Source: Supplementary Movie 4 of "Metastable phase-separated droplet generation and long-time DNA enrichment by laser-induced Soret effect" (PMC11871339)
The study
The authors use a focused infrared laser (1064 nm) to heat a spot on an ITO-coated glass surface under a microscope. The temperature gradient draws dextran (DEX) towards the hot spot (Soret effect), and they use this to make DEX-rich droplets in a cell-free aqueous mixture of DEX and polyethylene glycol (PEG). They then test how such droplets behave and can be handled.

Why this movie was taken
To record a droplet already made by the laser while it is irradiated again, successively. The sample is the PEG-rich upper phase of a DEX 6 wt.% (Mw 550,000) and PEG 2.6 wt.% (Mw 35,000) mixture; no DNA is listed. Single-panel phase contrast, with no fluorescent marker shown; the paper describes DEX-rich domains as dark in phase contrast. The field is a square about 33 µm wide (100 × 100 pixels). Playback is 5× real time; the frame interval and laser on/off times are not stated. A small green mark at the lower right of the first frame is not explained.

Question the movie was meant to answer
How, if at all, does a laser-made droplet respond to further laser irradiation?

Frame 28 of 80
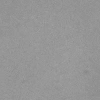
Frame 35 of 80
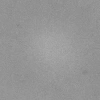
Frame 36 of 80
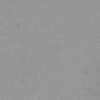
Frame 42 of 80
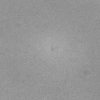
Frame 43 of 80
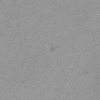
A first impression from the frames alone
Two equally brief exposures have opposite outcomes. Seen: the bright zones at frames 35 and 42 each occupy about one frame. After the first, the cluster of specks is gone (36). After the second, one domain is darker and more compact than any speck before it (43), and it persists. Inference: exposure length in frames cannot by itself decide between dispersal and gathering. The starting state differs, with specks spread over about 5–7 µm before frame 35 and about 3 µm before frame 42. A compact enriched patch may be collected while a loose one dissolves, by thermal drawing-in, merging or optical trapping. Pulse length within a frame, power and beam position are unknown.

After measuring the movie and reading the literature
Brief laser pulses spare only the central droplet
In one movie, two laser flashes seen for one frame each left different results, a blank patch where specks soon regrew and then a single darker droplet where a speck already sat under the laser focus, but one such pair cannot show why.

What cannot be tested comes first: there is one pair of one-frame flashes, no laser log, and no second pair in the three other movies opened. The cause of the difference is therefore inferred.

The observation is real in part. After the laser-made droplet is nearly erased by two long exposures, faint specks reappear at its site, as the paper describes after laser-off. Flashes at frames 35 and 42 fall on such clusters with the same centre and similar brightness. The first leaves a nearly blank frame, yet two weak specks are detectable and a tighter cluster regrows by frames 38-41. The second leaves a compact domain of 12 noise-SD, later 14.6-16.4, stronger than any speck in frames 29-41. So the outcomes differ in the next frame, but the first was not complete dispersal. My earlier statement that total darkness fell both times is no evidence of loss: halos made a similar sum change sign in Movie 5.

Before frame 35 the strongest specks lay about 1.6 µm off the glow centre; before frame 42 the strongest lay on it and survived through the flash. In Movie 4, 3 of 3 exposures of one or two frames spared a strong central speck, but only 1 of 3 strengthened it. Two weakened it, and the four-frame exposure at 66-69 erased it. Survival at the focus is thus better supported than gathering.

Movie 5, sampled finely at onset but showing one spontaneous droplet, gives a possible mechanism. Satellites vanish within a few frames while the central object gains 43%, 29% and 80%; 23 of 30 linked satellite steps are inward, against 52 of 106 with the laser off. Against this, an onset with almost no satellites gained 22%, so only 2 of 3 gains stand clear. Most satellites could not be linked, a fixed-aperture measure falls at onset, the net gain after the short exposure was about 20%, and the first long exposure halved the central signal.

I favour, at about even odds, position relative to the focus combined with unrecorded pulse length. The first reader was right that frame count alone cannot decide the outcome; the compact-versus-loose rule is neither shown nor excluded. The caption already names a balance of mixing and induction, and gathering at an infrared focus is published. What remains new is small: one contrasted pair, and an onset measurement in one droplet.

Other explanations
1. Different pulse length or dose within a frame (about 45% as a contributor; overlaps the best reading). FOR: afterglow and glow larger at 35; Movie 5 shows rise then decline within an exposure. AGAINST: glow differs by only 7%; no log.
2. Compact gathers, loose dissolves (about 25%). FOR: spreads differed. AGAINST: 1 pair; spread is confounded with distance to focus; in Movie 5, satellites up to about 4 µm away vanished while the central drop persisted. Not excluded.
3. Chance or ripening between frames (about 15%). FOR: merging occurs unaided in Movie 5 (161-162); n=1. AGAINST: central signal flat in frames 39-41 (8.1, 7.1, 7.1 grey levels), then 12.9 at 43.
4. Focus or contrast artefact (about 5%). AGAINST: background level and noise are equal before and after, and the dark domain lasts 16 frames. Thermal lensing does affect frames with the laser on.
5. Uniform heating alone (under 5%). AGAINST: bulk sample shows no phase change with temperature, and a heated droplet returned on cooling, though it looks smaller in Supplementary Fig. 9.

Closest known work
PMC11871339 (source, opened): same movie and system; states the mixing-versus-induction balance, satellites and laser translocation. Does not compare exposures or relate them to distance from the focus.
PMC13261097 (opened, passages): ionic-liquid droplets under 1064 nm trapping; small droplets gather and fuse at the focus, and the drop shrinks at lower power. Nearest outside paper; differs in LCST mixture, tight trap and no repeated brief flashes.
PMC4390863 (opened, passages): dextran/PEG droplets moved and fused by infrared tweezers; no ITO heating or laser-driven loss in the passages read.
Walton and Wynne 2018/2019: seen only as references, not opened.
Left as new: the single-pair contrast in Movie 4, its link to whether a speck sits on the focus, and a measurement of gathering at laser onset in one Movie 5 droplet.

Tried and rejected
Beam displacement between flashes: rejected, 0.2 µm. Noise peaks: rejected, no more than 2 false per frame. Integrated darkness as a measure of dextran: dropped, because halos make a similar sum in Movie 5 change sign. 'Both flashes lost material' is withdrawn with it. '3 of 3 onsets' for gathering: cut to 2 of 3 after the onset with almost no satellites rose 22%; that onset also has one faint satellite at frame 180. Net capture in Movie 5: tested, only about +20% after the short exposure, and a loss across the first long one. Constant laser power: not supported, glow steps from 31 to 22 inside the first exposure and is about 29 vs 19.7 in later long ones. Movies 1 and 3 differ in scale or handling and contain no comparable pair in the frames viewed.

